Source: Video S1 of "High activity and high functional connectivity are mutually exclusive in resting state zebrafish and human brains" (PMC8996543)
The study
The authors record spontaneous neuronal activity in the forebrain of awake, resting zebrafish larvae with a light-sheet microscope (iSPIM), and ask how the activity of a neuron relates to its functional connections, measured as correlations between activity traces.

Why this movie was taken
It is an example of the imaging data from which single-neuron activity is extracted. The larva is 6 days old, Tg[HuC-H2B-GCaMP6s]: neurons express a calcium sensor in their nuclei (grey, brighter when calcium rises). It is half-embedded, paralysed with mivacurium chloride and given no deliberate stimulus. Recordings cover the dorsal telencephalon and habenula, in 26 planes 4 µm apart, about 2 volumes per second for about 15 min. The movie is a single panel; whether it is one plane or a projection, which part of the recording it covers and its playback speed are not stated. No clock is printed; the line at the bottom looks like a media-player progress bar. Scale bar 50 µm.

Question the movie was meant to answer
Can the calcium signals of individual neurons be followed over time in the resting forebrain, and where and when do they change?

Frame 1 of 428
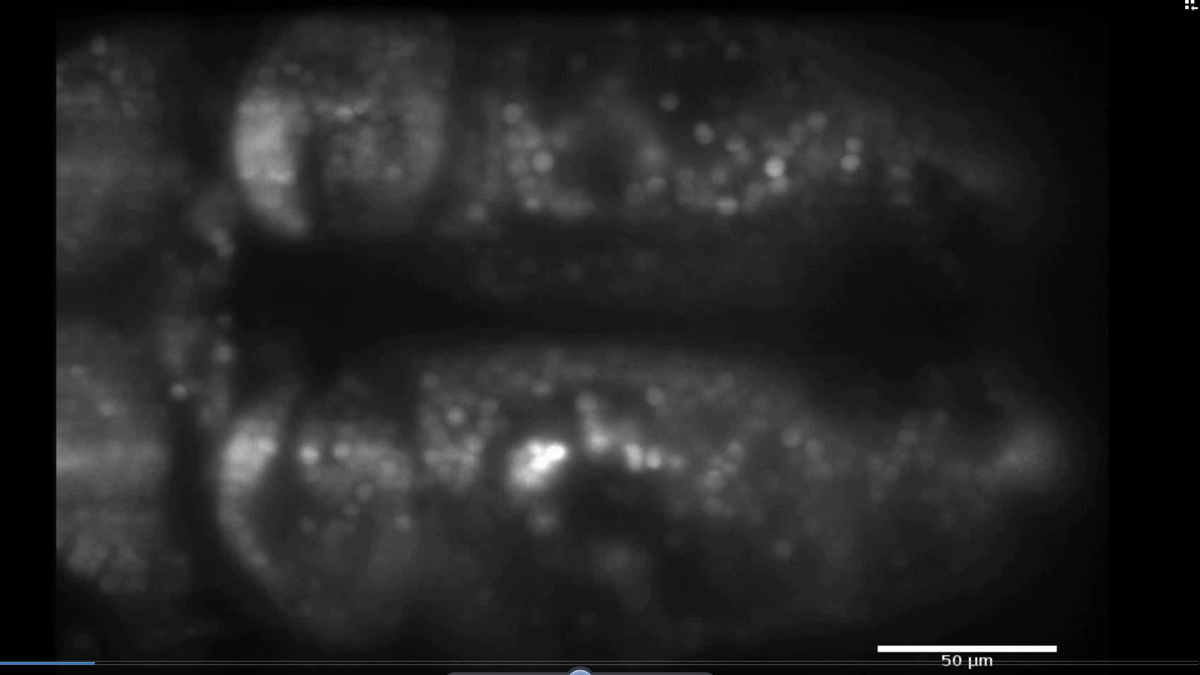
The forebrain of a resting larva is generating activity without deliberate stimulation, and its neurons report it through nuclear GCaMP6s. When a neuron fires, calcium enters through voltage-gated channels and some reaches the nucleus. The nuclear signal is therefore a delayed, smoothed record of firing, lasting seconds with this slow sensor, and it leaves axons and dendrites largely unlabelled. The paralysed larva cannot swim, but its circuits keep running, and the experiment asks whether each cell's activity can be followed and later related to that of its partners.

The paired, rounded masses, each roughly 60 µm across, are probably the habenulae, with the telencephalic lobes ahead of them and probably the front of the optic tectum behind. Many telencephalic nuclei stand out singly, whereas packed habenular nuclei partly merge. Dark pockets among the cells are probably neuropil or cell-free space.

A compact cluster in one telencephalic lobe far outshines its neighbours, with no equally bright counterpart across the midline. These cells may share a calcium rise or express more sensor, but they also lie on a bright band that runs straight along the body axis through the habenula and tectum of the same side. Light sheets often leave such stripes (PMC6158350), so uneven illumination probably adds to the cluster's brightness. A single frame cannot separate these causes; a cell changing out of step with others on the band would favour activity.

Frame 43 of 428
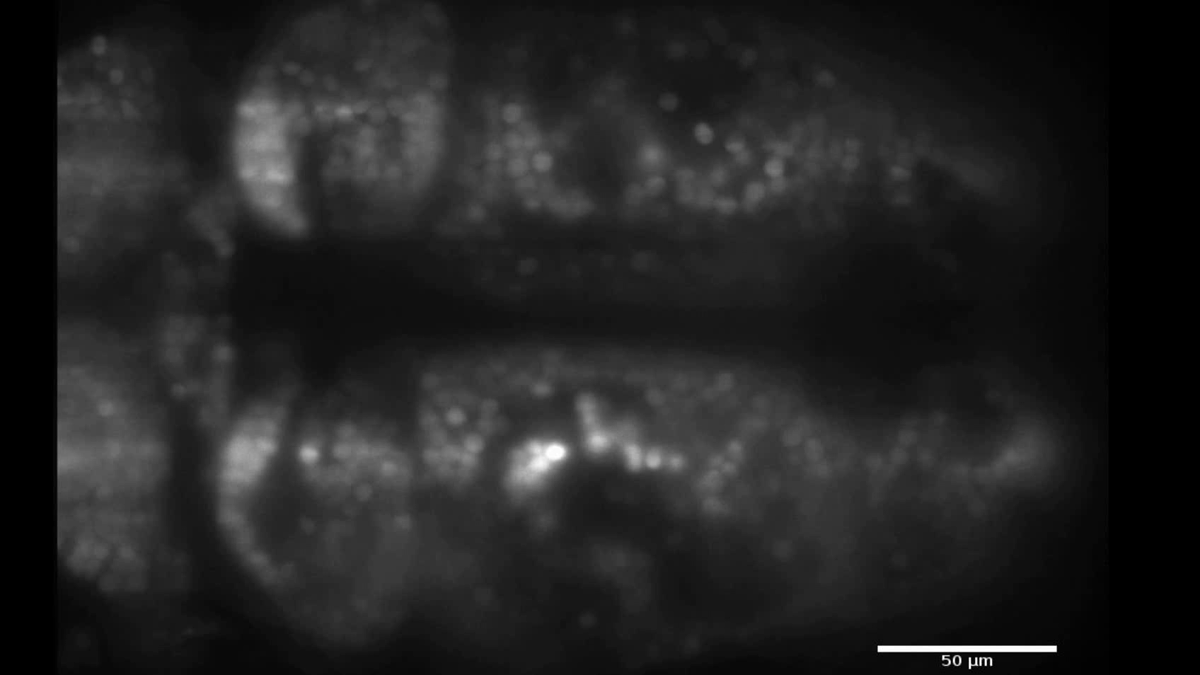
Calcium is falling in several neurons of the lobe opposite the bright cluster, each at its own pace, so neighbouring cells are separating in their activity. The most anterior bright nucleus there loses most of its signal, the brightest nucleus and one on the medial arc fade more gradually, and all stay in place. A more lateral nucleus instead brightens again by about half before slipping back. Such different courses in one lobe fit neurons whose firing stops or restarts, with pumps clearing calcium and the slow nuclear sensor lagging behind; bleaching should dim cells more evenly.

Within the bright cluster the evidence is weaker. Its rear cells dim by less than a tenth, which bleaching or a slow change in illumination along the bright band could explain. The front, medial cell is too bright for the display to show changes, so its steadiness says little. In the row ahead of it, the frontmost nucleus brightens slightly while the two behind hold steady. In the probable habenula on the same side, one nucleus near the dark pocket stays bright while its neighbour on the same band loses more than half its signal. Cells sharing one line of light differ, so some of this is real calcium.

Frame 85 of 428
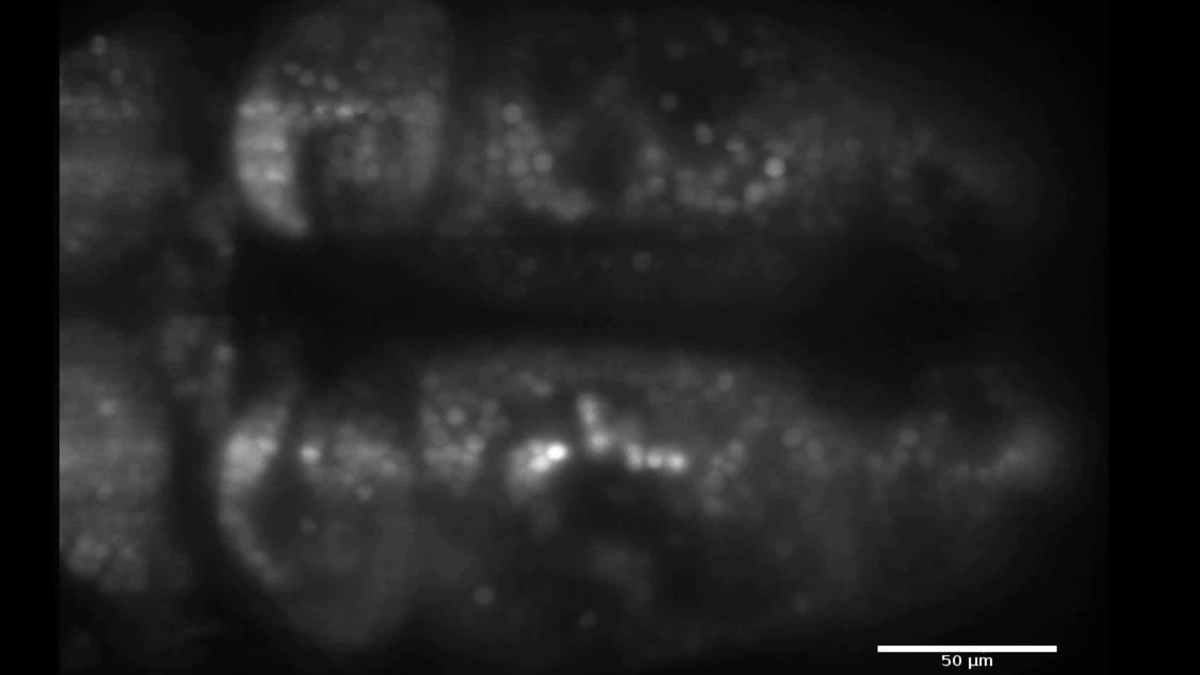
Individual telencephalic neurons are now becoming active on different schedules while much of the surrounding population stays quiet or keeps fading. In the row ahead of the bright cluster, the frontmost nucleus climbs in steps until it matches or outshines the two behind it, which change far less, so its calcium is probably building over repeated firing. In the opposite lobe, the brightest nucleus of the opening, which had been fading, flares abruptly to well above its neighbours and then declines. Its rise within one step and fall over several fit a new burst of spikes followed by calcium clearance. A nearby cell that was bright earlier keeps dimming. Far lateral to the cluster, a nucleus barely visible before emerges from the background and is still clear at the end.

The cells around these neurons hold their positions and do not brighten with them, which argues against a focus shift and against bleaching. The cluster's front cell remains intense throughout, but it sits at the top of the display range, so sustained firing, high sensor expression and strong illumination cannot be told apart.

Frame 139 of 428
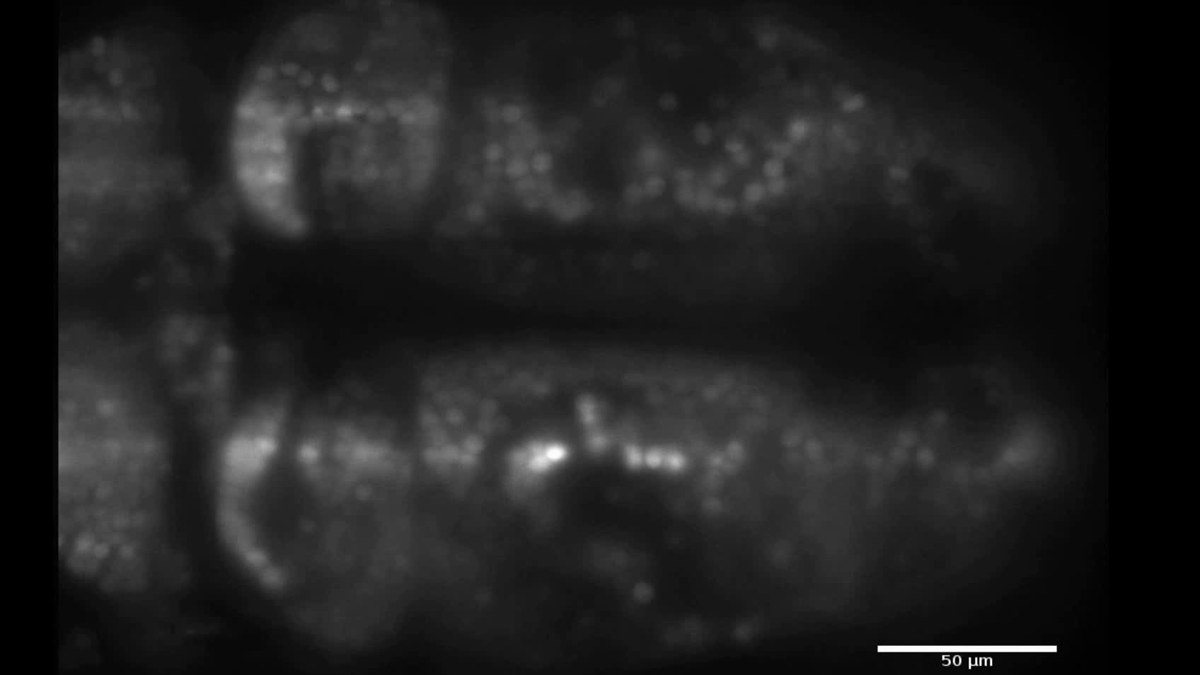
Activity is passing from one set of telencephalic neurons to another. In the opposite lobe, the nucleus that flared earlier now fades gradually, consistent with calcium clearance after firing slowed. A cell just medial to the bright cluster rises and declines within the first half of the interval, a complete brief episode. Later a nucleus farther forward and lateral in the opposite lobe brightens quickly, probably after a burst of spikes, while the cells around it change less.

By the end, a far lateral nucleus in the cluster's lobe, beyond the dark pocket, appears abruptly, and two or three near that lobe's edge and one near the front of the opposite lobe brighten at the same step. The fine cell pattern in the probable tectum and habenula does not jump at that moment, so shared input to these neurons is likelier than tissue moving in depth. One lateral nucleus had already begun to rise, so the group was not perfectly synchronous.

The row ahead of the cluster has evened out, as its frontmost cell peaks early and then settles, while the short column behind the row has dimmed. The cluster's front cell barely changes, still too bright on the display for its activity to be judged.

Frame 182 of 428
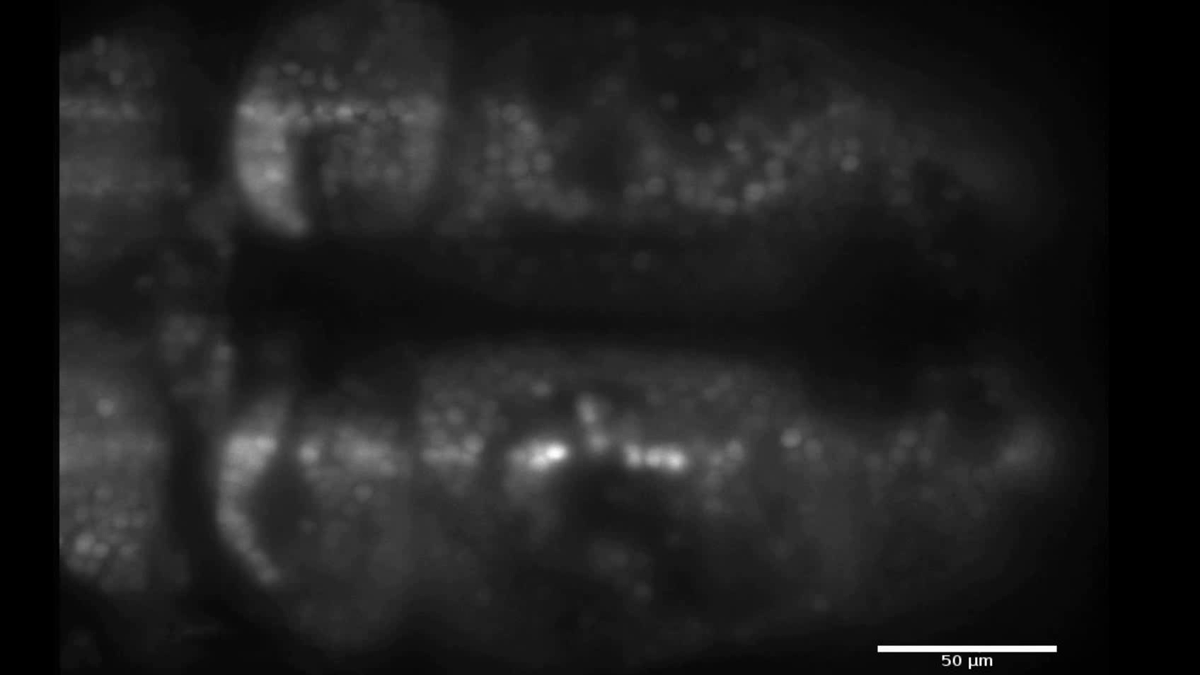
Firing continues to move between telencephalic neurons, and each active cell shows its own brief calcium episode. In the opposite lobe, a nucleus along the medial arc brightens first, stays high and then fades. A faint nucleus closer to the midline rises soon after and also declines. Later, a more anterior nucleus in that lobe flares and quickly dims, while one ahead of the cluster's row rises at about the same time but holds its signal longer. A quick rise followed by a slower fall fits a burst of spikes and then calcium clearance. The longer plateau probably reflects continued firing, and the shared onset alone does not show that the two cells are connected. The frontmost cell of the row also rises, dips and rises again, so it leads the row once more while its two neighbours stay level.

The lateral nuclei that appeared together earlier have now faded, as has the bright one near the front of the opposite lobe. Because they dim in place and gradually, firing becomes more likely than a shift in depth. The cluster's front cell remains bright, still without a clear activity episode.

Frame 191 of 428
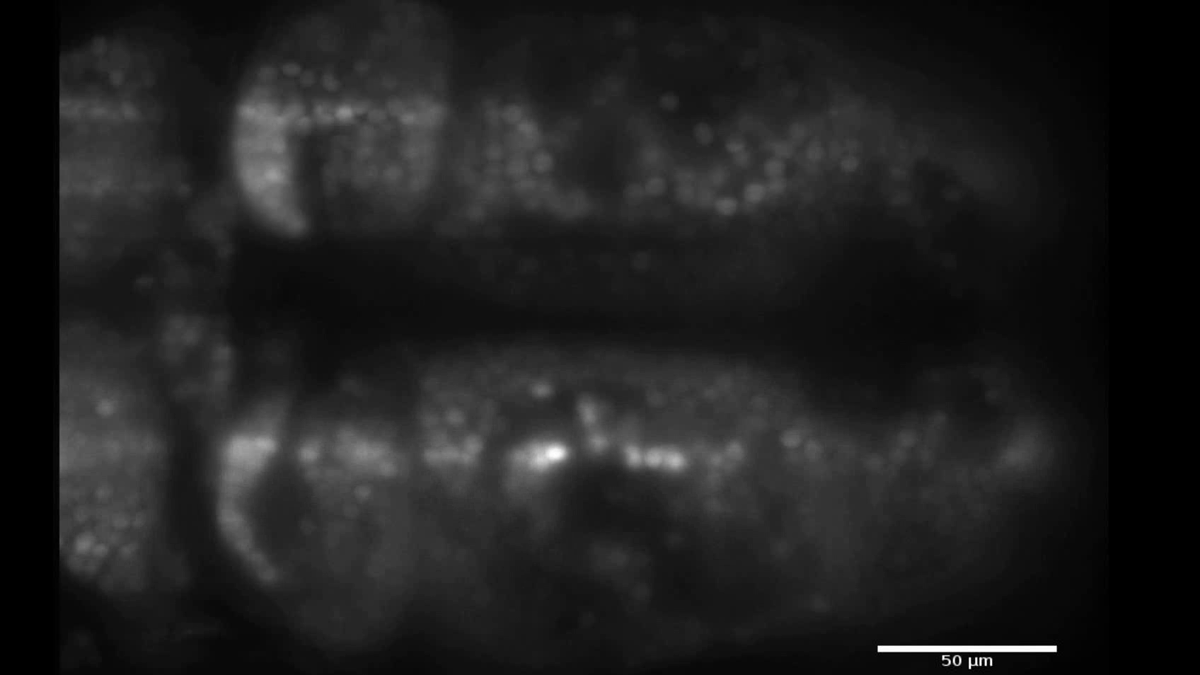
A neuron just medial to the bright cluster is probably starting another firing episode. Its nucleus is dim and almost unchanged for the first half of the interval, then brightens clearly in place by the end, while the cells around it stay nearly steady. In the opposite lobe, a nucleus of the medial arc nearly doubles its signal one step earlier and then begins to decline, while its neighbours hold level. A rise in a single cell fits calcium entering during a burst of spikes better than a focus shift, which should alter its neighbours too. Half of the field also brightens briefly in mid-interval, but tectum, habenula and telencephalon share that change, so it is a flicker of illumination rather than activity.

Meanwhile, the nucleus ahead of the cluster's row, which held its signal earlier, is now fading, so its plateau was a finite calcium episode and its firing has probably slowed. The row's frontmost cell dims too. The cluster's front cell stays intense, so the balance between its activity and its sensor level remains unknown.

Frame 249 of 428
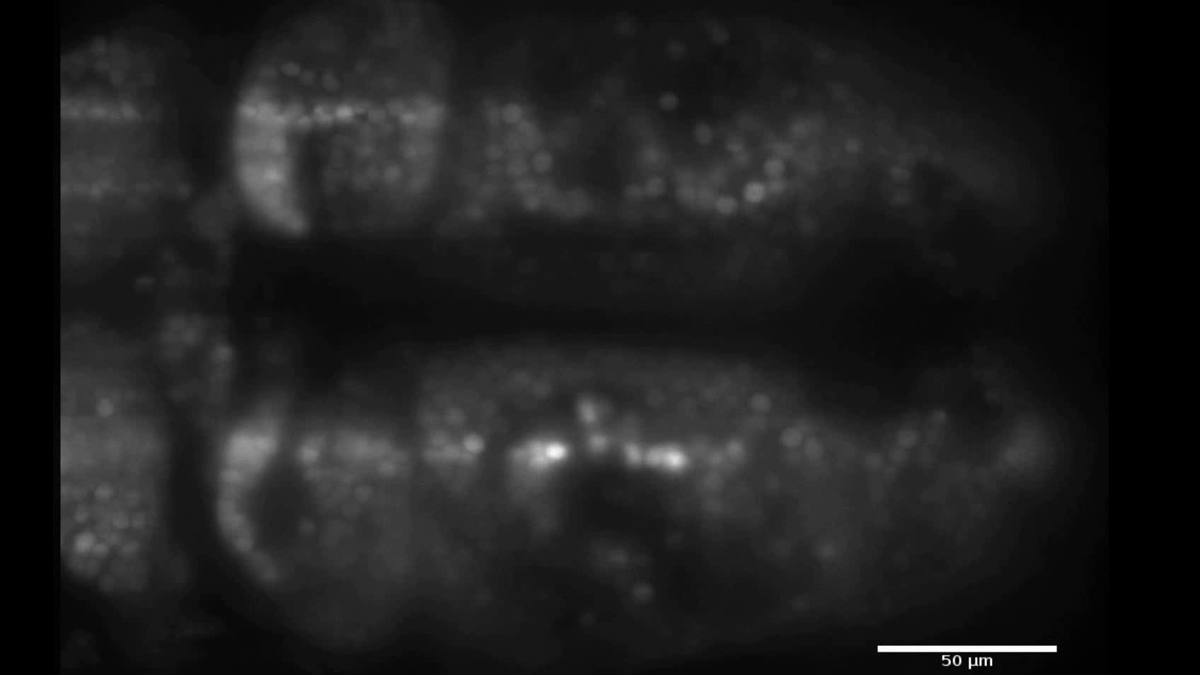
The same neurons are being recruited again, so some telencephalic cells fire in repeated episodes separated by quieter periods. The frontmost cell of the row ahead of the bright cluster brightens sharply again late in this interval and once more clearly outshines the cells behind it. The far lateral nucleus beyond the dark pocket, lost since its earlier episode, reappears at the same place at about that time, and two anterior cells of the opposite lobe flare again near mid-interval, together with the one ahead of the row. In the medial arc, one nucleus fades and then recovers while its anterior neighbour rises and stays high. Their different time courses argue against a focus shift, and neighbouring cells evidently need not fire together.

The neuron just medial to the cluster dims gradually, completing the rise and decay expected of a burst followed by calcium clearance. A nucleus behind the cluster rises quickly as this one starts to fade, then declines slowly, fitting a short burst reported by a slow sensor. The cluster's front cell stays intense but starts to weaken at the end.

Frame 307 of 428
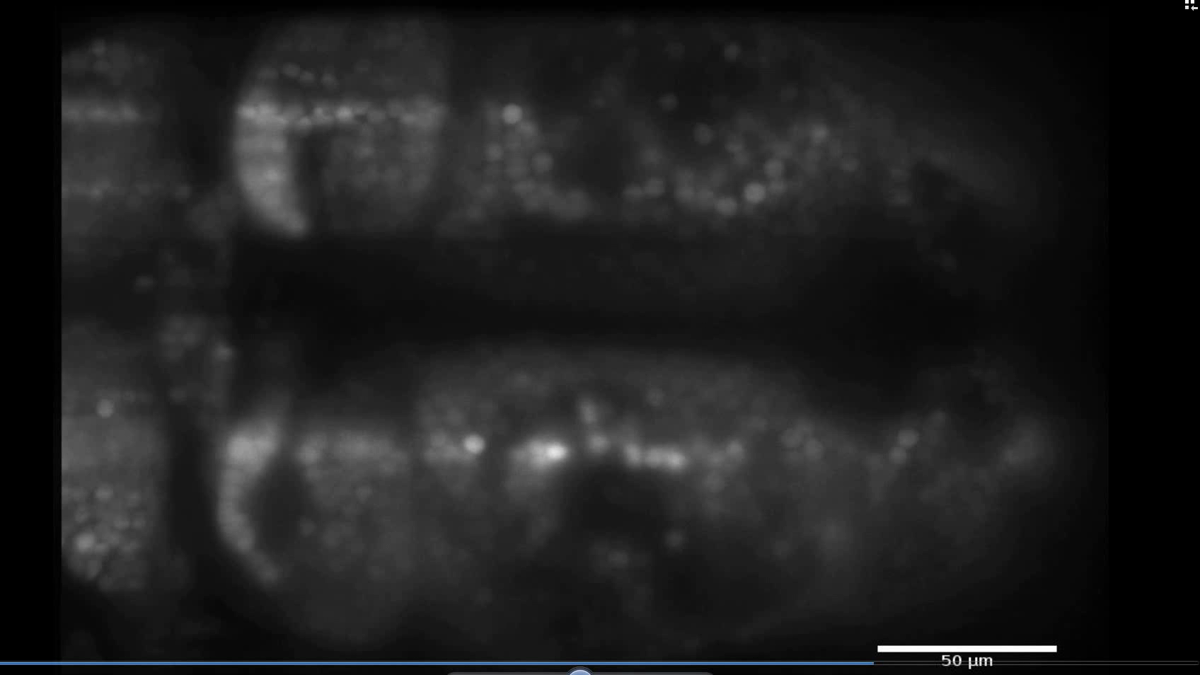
A neuron just behind the bright cluster fires in two separate episodes, probably the same cell that had been declining in the previous interval. Its nucleus brightens sharply at the start, falls back by roughly half of that rise or more, jumps again to a similar peak and is fading once more by the end. Two fast rises, each followed by a slower fall, fit two bursts of spikes with calcium clearance between them rather than one sustained discharge. The frontmost cell of the row does the opposite at first: it loses much of its lead as that neuron rises, consistent with clearance after its own episode, though it still stays ahead of the cells behind it. Opposite timing alone does not show that one cell inhibits the other.

The cluster's front cell now shows its first clear change: it dips, recovers and dips again, while the cells just behind it and in the row hold level or decline smoothly. A recovery confined to this one nucleus fits renewed firing better than drift or bleaching. Around mid-interval, a nucleus near the front of the cluster's lobe becomes clearer and persists. Later, one at the back of the opposite lobe brightens while its neighbours hold steady, as expected of individual firing. The medial arc changes little.

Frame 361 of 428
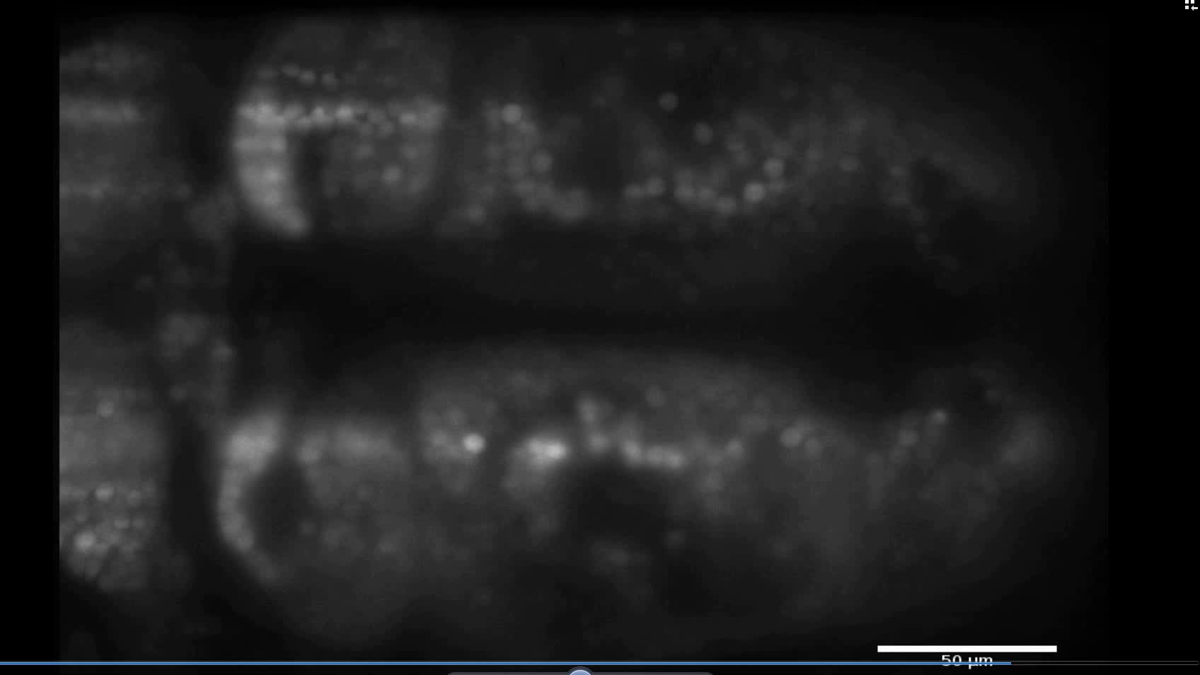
The cluster's front cell is losing signal, unevenly. Its nucleus dims from early in the interval, recovers slightly around the middle and then falls until it barely exceeds the cell behind it. It loses about a fifth of its brightness, more than the cell behind it or the tectum and habenula on the same bright band, so part of its earlier intensity probably reflected firing. The rest is less certain: the row also fades, the tectum's cell pattern keeps changing, and slow movement in depth or a change in the light along the band would dim all these cells together. The back nucleus in the opposite lobe and a bright cell of its medial arc fade too, probably through clearance after their earlier episodes.

Other neurons follow clearer courses. The cell behind the cluster first keeps falling, then rises quickly again, stays high for a while and declines, a third episode in close succession. At about the time it rises, a nucleus at the front of the opposite lobe appears and then slowly fades. Around mid-interval, a nucleus ahead of the row brightens quickly in place and then partly fades, as after a short burst. These separate courses are not easily explained by drift.

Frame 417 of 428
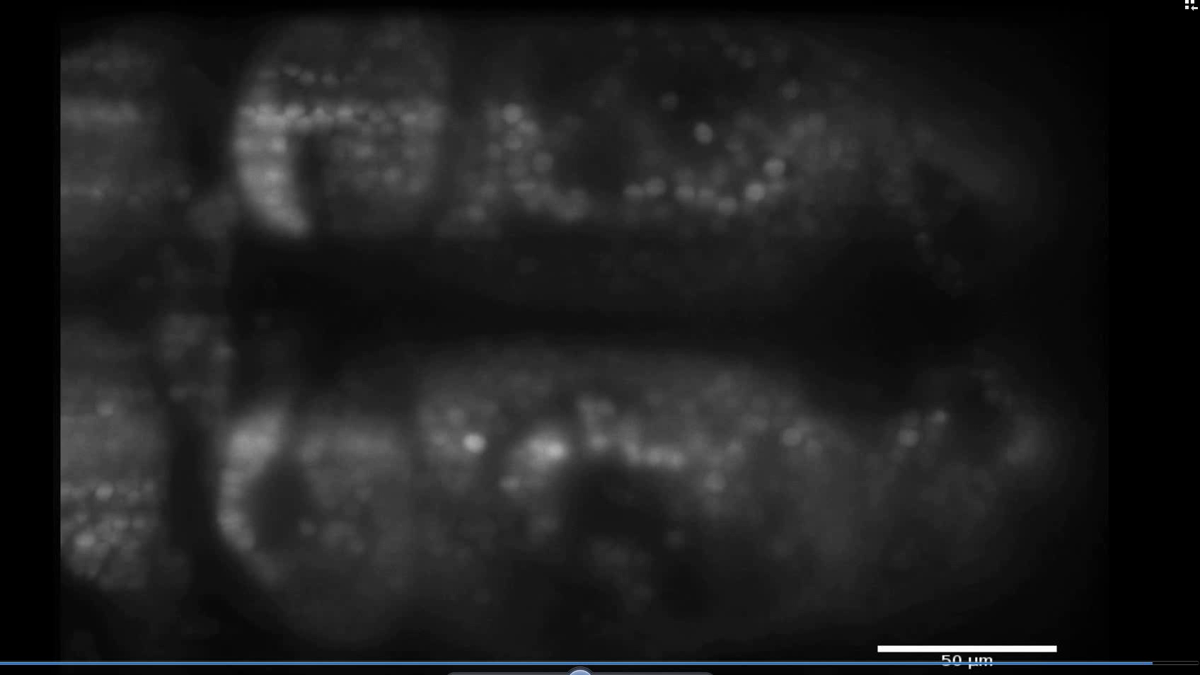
Single telencephalic neurons keep firing in short, separate episodes as the movie nears its end. Ahead of the row, a nucleus, probably the one that flared in the previous interval, brightens again early and soon fades, as expected if a second brief burst is followed by calcium clearance. In the opposite lobe, a lateral nucleus that was faint at the start rises quickly late in the interval, while the slightly more posterior cell near it flares at the beginning and has already faded by then. Their separate timing at steady positions favours independent firing over a depth shift, although it does not reveal whether the cells are connected. The far lateral nucleus beyond the dark pocket of the cluster's lobe also rises weakly early on and fades, in place.

By the end, nuclei also emerge beside the back of the bright cluster and lateral to the row. Depth changes could contribute to these. The cell behind the cluster fades steadily for most of the interval, so its series of episodes has paused, and then recovers a little near the end. The cluster's front cell shows no clear recovery of its former dominance, so its decline was not just a momentary dip.

